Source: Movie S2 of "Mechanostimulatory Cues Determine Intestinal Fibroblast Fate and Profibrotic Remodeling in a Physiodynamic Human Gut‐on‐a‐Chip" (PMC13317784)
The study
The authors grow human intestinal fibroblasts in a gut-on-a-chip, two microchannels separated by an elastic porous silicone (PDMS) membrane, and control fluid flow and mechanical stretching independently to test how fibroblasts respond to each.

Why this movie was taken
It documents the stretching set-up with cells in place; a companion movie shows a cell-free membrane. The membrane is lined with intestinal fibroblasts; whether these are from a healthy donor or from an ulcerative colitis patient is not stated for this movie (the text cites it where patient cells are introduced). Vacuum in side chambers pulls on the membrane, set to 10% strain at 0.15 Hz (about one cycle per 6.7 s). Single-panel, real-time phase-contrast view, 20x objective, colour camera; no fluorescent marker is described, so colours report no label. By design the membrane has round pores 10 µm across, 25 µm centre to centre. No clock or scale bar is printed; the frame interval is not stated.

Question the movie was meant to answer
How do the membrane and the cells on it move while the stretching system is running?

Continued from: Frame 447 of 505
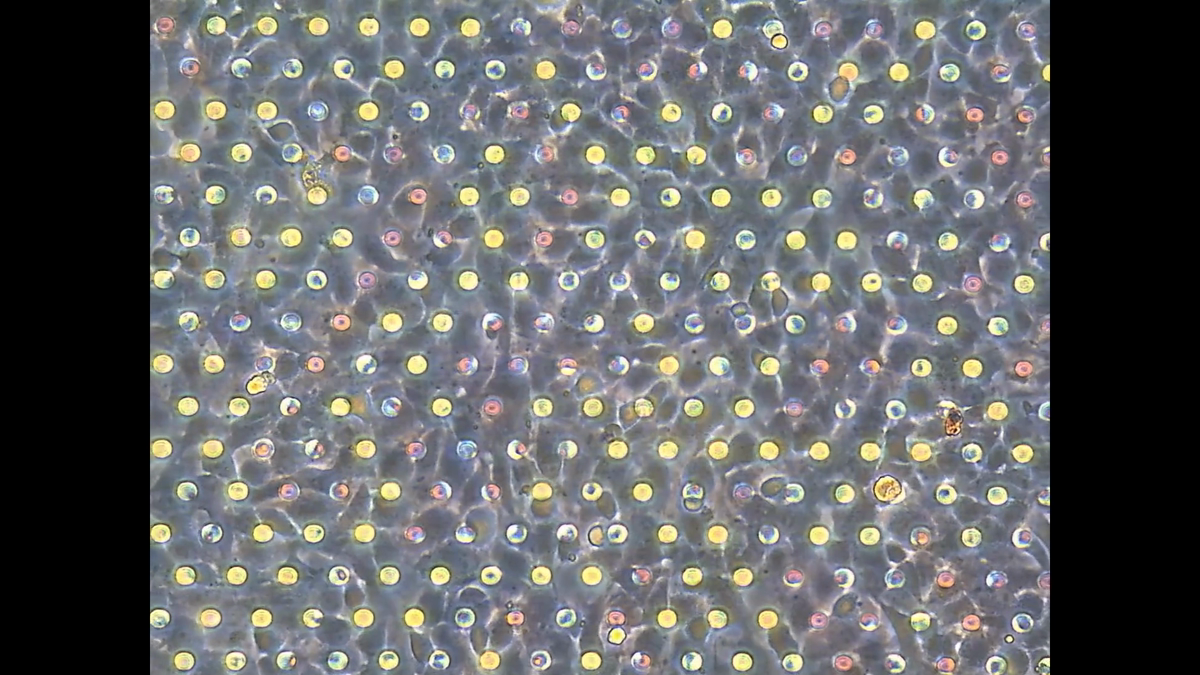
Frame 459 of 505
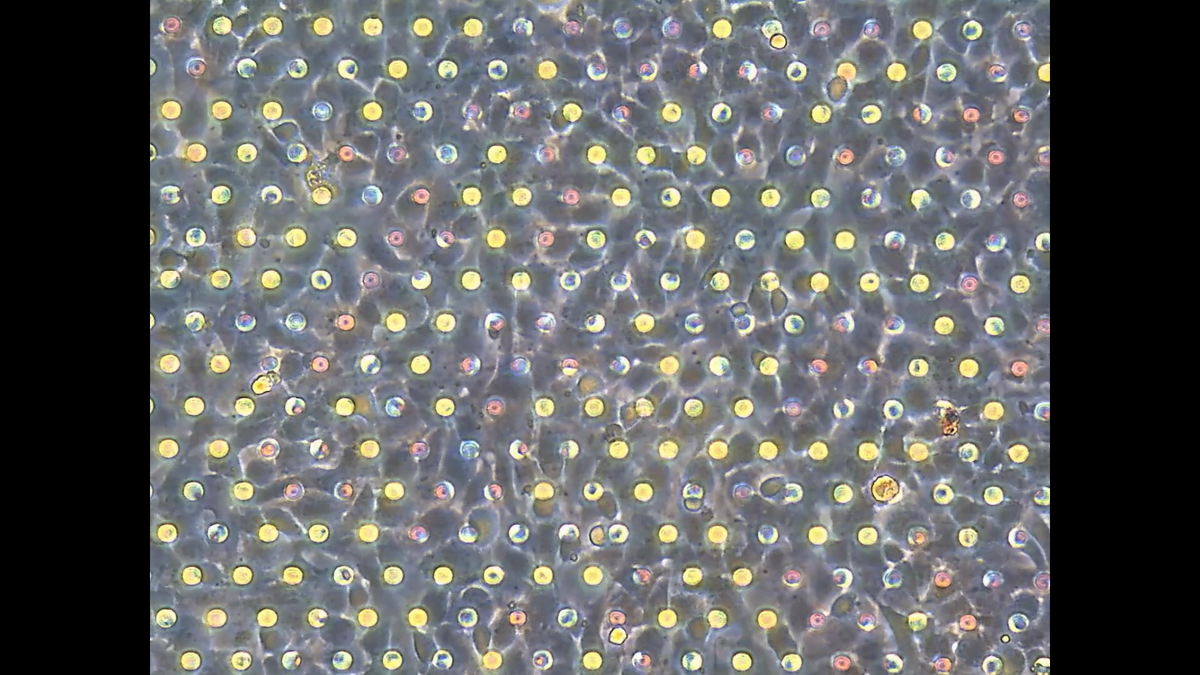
The third release is still under way, and the recoiling membrane continues to shorten the fibroblasts at a nearly steady rate, without yet reaching the pause near rest. Pore spacing along the pull falls by about another 1.3%, leaving roughly 1% of stretch, while row spacing holds. The second release reached this level about 160 frames earlier, so most of the third load comes off on the same schedule.

Borders, pore contents and granular bodies again return beside the same pores without gaps or wrinkling. The strain history therefore seems to be set by the device and not measurably changed by the cells. If layers from healthy and patient donors adhere this well, both should receive nearly the same deformation, and differences in their response would more likely arise from how they sense or process it, for example through adhesion composition, actomyosin tension or downstream signalling. This movie shows only the matched motion and cannot test those differences.

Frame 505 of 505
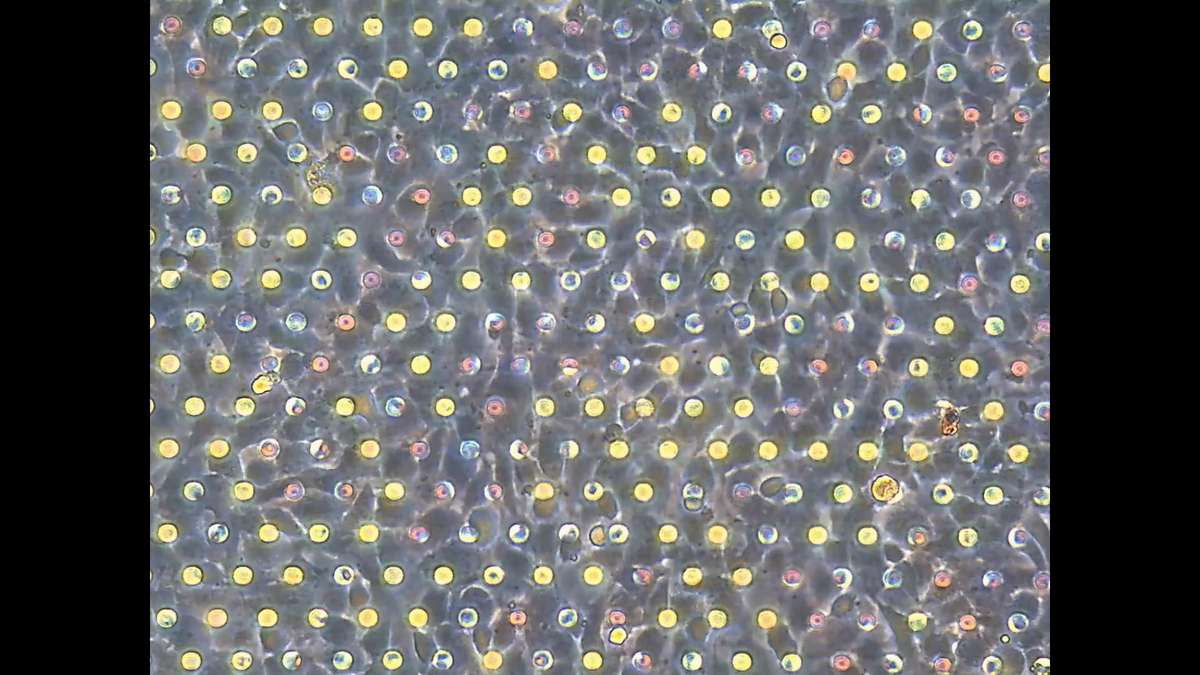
The fibroblasts have completed a third cycle, and a fourth pull has just begun to lengthen them. The recoiling membrane slowed and paused briefly about midway through the interval, within a tenth of a percent of its original spacing, then reversed and sped up. Pore spacing along the pull is again roughly 1% above rest. The first pull reached this level nearly 480 frames earlier, or three cycles of about 160 frames.

The layer can therefore be compared at almost equal strain during release and reloading. Borders, pore contents and granular bodies fall in the same places both times, so any viscous lag of cells behind the membrane is below what this view resolves, about 0.1 µm.

Over the movie, the cells move as a bound, passive layer: lengthened uniaxially to about 5.5%, not the set 10%, then released with no visible slip, tearing or realignment. Any talin, Piezo1 or YAP response known from other cells would begin beneath this repeatable motion, but phase contrast cannot show it.

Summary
Human intestinal fibroblasts form a nearly continuous layer on porous PDMS, and vacuum stretches the membrane and the attached cells together. The layer is at rest at frame 1, and the first pull is under way by frame 29. Pore spacing along the pull peaks about 5.5% above rest soon after frame 73. The membrane turns slowly, then recoils (113–139). Second and third pulls follow, nearing their peaks around frames 231 and 387 and topping out at the same 5.5%, and a fourth has begun by 505. One cycle takes about 160 frames, with the release slightly longer than the pull. At the set 0.15 Hz this gives 24 frames per second, so the movie lasts about 21 s. Spacing across the pull does not change measurably, so cells gain area as they lengthen.

Borders and refractile bodies return beside the same pores each time, to within about 0.1 µm over three cycles. Integrin adhesions and contacts between cells probably carry this load, but they are not visible. No migration, realignment or detachment appears.

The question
The membrane and its cells move together: they lengthen along one axis, pause near full stretch, recoil, and pause briefly at rest. Pores move apart around a nearly still region, become oval under load, and round up again. Frames 1, 113, 231, 369 and 505 show this best; 113 (recoiling) and 369 (loading) have almost the same strain and arrangement.

The movie answers the question clearly for in-plane motion. It is only partial for calibration: average strain in view peaks near 5.5%, not 10%, and frequency cannot be checked without a clock. The companion cell-free membrane peaks near 6.5% with the same 160-frame cycle, so the cells cannot account for most of the shortfall. Adhesion forces and signalling are not shown, nor are slower responses, which would outlast three cycles.

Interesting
The fibroblasts look polygonal and closely packed, with no common orientation. Crowding, little previous stretching, or a particular activation state could explain this. The shape is clear but its cause is uncertain. Vimentin, PDGFRA, α-SMA and EpCAM staining, followed by imaging over hours of stretch, would test identity, state and realignment.

At peak load the pore mouths lengthen by about 9.5%, nearly twice the sheet average, and their uneven contents persist through the cycles. Cell processes that bridge or enter pores may therefore feel more strain than their neighbours. The set 10% might describe pore deformation, though that is a guess. The ovalling is clear; occupation by cells is probable only for some pores. Confocal imaging of membrane and actin labels, with strain mapping around pores, could test this.

Rounded bodies keep their dark outlines throughout, but several outlines and the broad contrast of the layer weaken slightly at each peak and recover near rest. The layer may shift slightly out of plane, which qualifies the view of mostly in-plane motion. The cell-free membrane shows a stronger cyclic change in contrast, so membrane bending or a focus effect is more likely than a cell response. Beads imaged in depth during pumping would test whether bending adds to stretch.

